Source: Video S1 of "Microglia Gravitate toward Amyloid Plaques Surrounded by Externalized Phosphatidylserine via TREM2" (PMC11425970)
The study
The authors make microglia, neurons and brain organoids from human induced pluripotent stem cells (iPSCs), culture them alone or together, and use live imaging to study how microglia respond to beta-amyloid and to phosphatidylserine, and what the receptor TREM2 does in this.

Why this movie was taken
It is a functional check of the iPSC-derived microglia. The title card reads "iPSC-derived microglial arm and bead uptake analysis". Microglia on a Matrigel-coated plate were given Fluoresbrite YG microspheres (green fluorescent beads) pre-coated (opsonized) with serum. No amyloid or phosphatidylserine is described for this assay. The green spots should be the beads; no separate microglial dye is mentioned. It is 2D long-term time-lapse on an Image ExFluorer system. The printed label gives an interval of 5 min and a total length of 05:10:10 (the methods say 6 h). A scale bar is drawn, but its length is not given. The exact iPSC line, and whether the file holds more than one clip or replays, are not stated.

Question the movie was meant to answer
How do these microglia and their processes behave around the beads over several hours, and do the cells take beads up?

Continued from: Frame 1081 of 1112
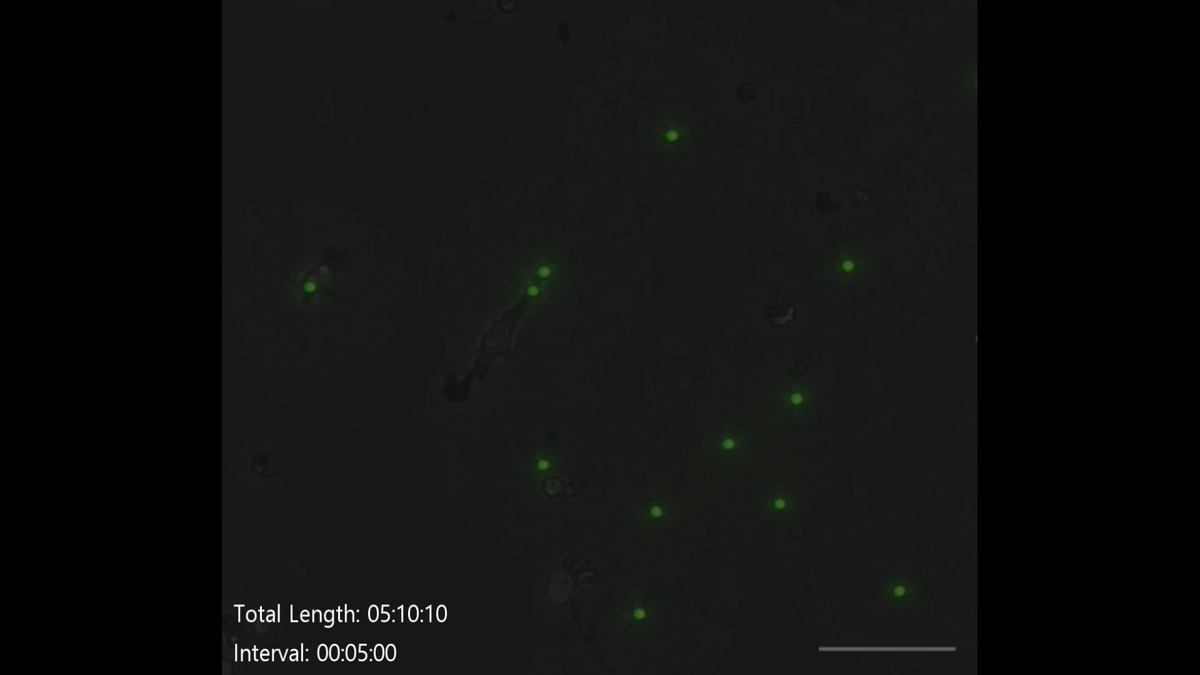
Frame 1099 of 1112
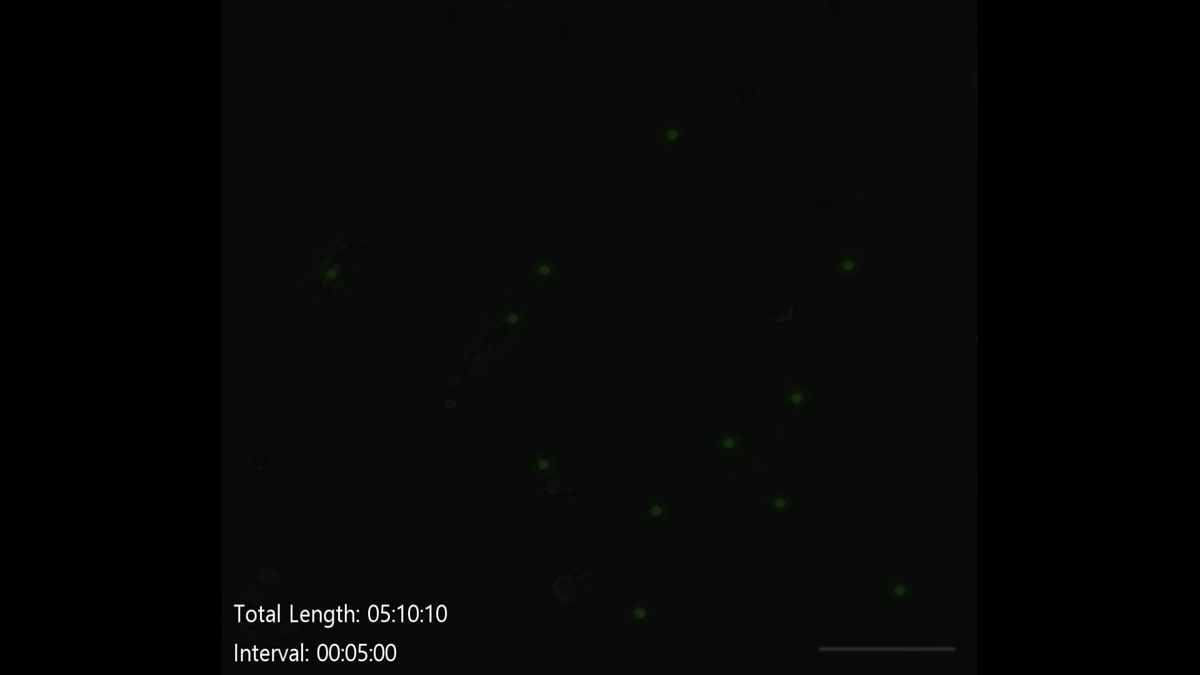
The pair-carrying microglia retracts its rear and takes only one of its beads along, in what is probably a single 5-min step. The narrow tail gives way to a shorter, more compact cell, and the nearer bead moves about three bead diameters with its trailing end. The outer bead stays put, so the gap grows from about two to five diameters. Myosin-driven rear retraction probably pulled the bead that was held by receptors or lay in a phagosome, while the other, held more firmly by Matrigel, was left behind. This supports my suspicion that this cell no longer carries both beads, and confirms that the outer one had not been durably engulfed, despite hours of contact.

In the same step, the bead-capturing cell carries its bead about two diameters, in the direction its body had just extended. Its hold survives another move, but the dim, flat view still cannot show internalization. The outlines then hold while the movie fades.

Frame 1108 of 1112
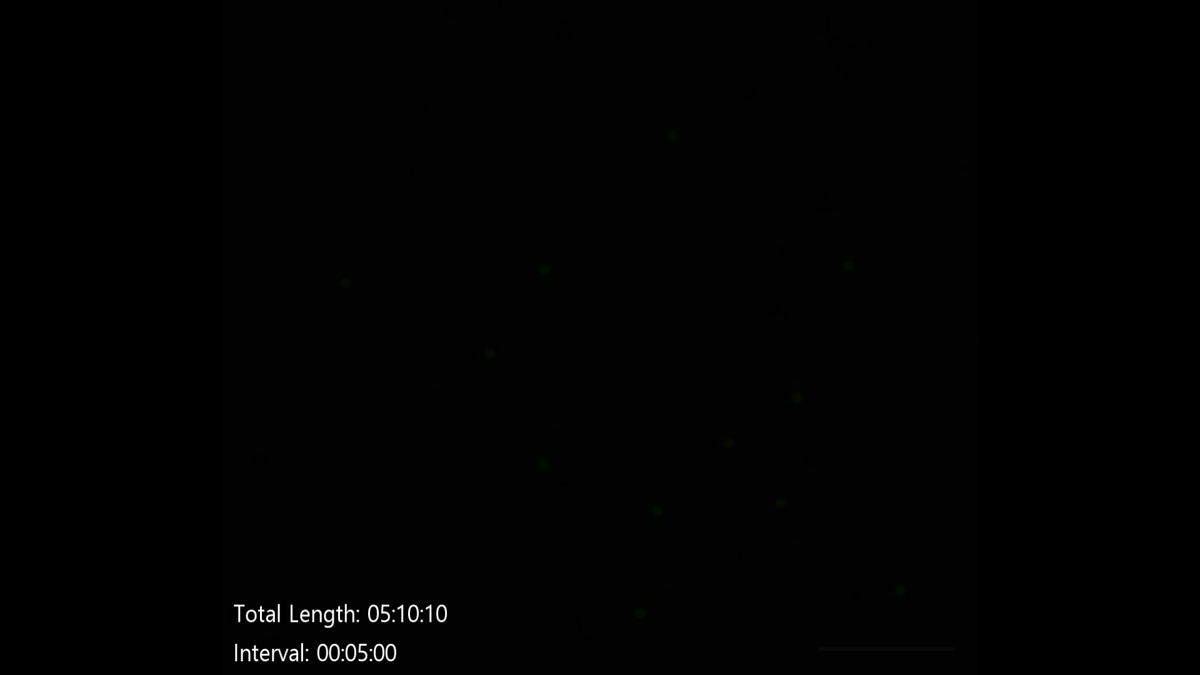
The pair-carrying microglia again pulls up its rear and takes its one remaining bead along. In a single 5-min step, the elongated cell shortens into a compact body, and the bead moves about four diameters toward the former front. The outer bead stays in place, and the gap grows from about five to nine diameters. A second move together makes durable attachment more likely for the carried bead and confirms that the other was left behind. Rear contraction probably does the pulling.

In the same step, the bead-capturing cell's bead moves by one to two diameters while free beads stay still, so its hold most likely persists, although the cell outline is now barely readable. A dark, branched body, probably another microglia, appears near the upper edge without a visible bead.

The last dimming is the fade-out. The movie ends with arm-assisted capture and transport of individual beads shown, but with no test of whether cells choose among them, and internalization still unproven.

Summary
Human iPSC-derived microglia search by alternately extending, turning and withdrawing arms, probably through actin assembly and actomyosin contraction, and serum opsonins may help them grip beads. The movie steps about once every 12 frames, with longer holds at the title and masks; counting about 63 image changes of 5 min gives close to the printed 5 h 10 min.

Cells reshape within single 5-min steps (by frame 250). Several touch beads and leave them (to 727), and some cells vanish or appear between images without a crawling path (391, 535), so attachment is probably weak. One mobile cell moves a bead up to 10 µm before both leave the field (667). The highlighted cell grows a long arm in about 20 min (829) and turns its tip beside a bead (886–913). In a single later step, body and bead converge, and the bead then travels with the cell for over an hour, to about 90 µm from where the arm met it (1045–1108). Another cell holds two beads through most of the movie, then moves off with one and leaves the other about 37 µm behind (1099–1108).

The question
Partly. The movie clearly shows how processes behave: they are dynamic, explore tens of micrometres, often pass or touch beads without taking them, and can lead to capture. Frames 727, 829, 886–913 and 1045 show the best sequence, and 1063–1108 show the captured bead moving with its cell while free beads stay put. This is durable capture and transport, in one cell seen from approach onward.

Uptake into the cell is likely for that bead but unproven, because a flat view cannot separate a phagosome from a bead on the surface. The abandoned bead (1099–1108) shows that long contact is not proof of uptake. No phagocytic cup was resolved, but in macrophages Fc-receptor cups form in 2–3 min (PMC7948798), so 5-min imaging could miss one.

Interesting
1. The highlighted cell's arm turns beside a bead, then body and bead converge (886–1045). The arm may sense targets and serve as a traction anchor. Convergence is well supported, sensing is weakly supported. In zebrafish brain, microglia form phagosomes at branch tips and carry them to the cell body (PMC9674339); here the body also moves. Test: compare turning toward opsonized and bare beads with random turning, and image F-actin at shorter intervals while inhibiting myosin II.

2. One cell keeps one bead and leaves its partner (1081–1108). The beads may differ in opsonin coating, Matrigel adhesion or engulfment stage. The separation is clear, the cause is not, and release of an ingested bead remains possible. Test: use pH-sensitive beads with an outside-only antibody, vary serum coating, and block Fc or complement receptors.

3. The upper branched cell touches a small rounded body, which is next seen against the cell about 18 µm away, while an opsonized bead about 12 µm from its old place stays put (829). The cell later leaves with a small body apparently attached but without a darker one (1045). This could be preference for dying cells or debris, or simply looser adhesion of that body. Confidence in the pickup is moderate, in preference low. Test: add annexin V and a viability dye, then mask phosphatidylserine or compare TREM2-deficient cells.

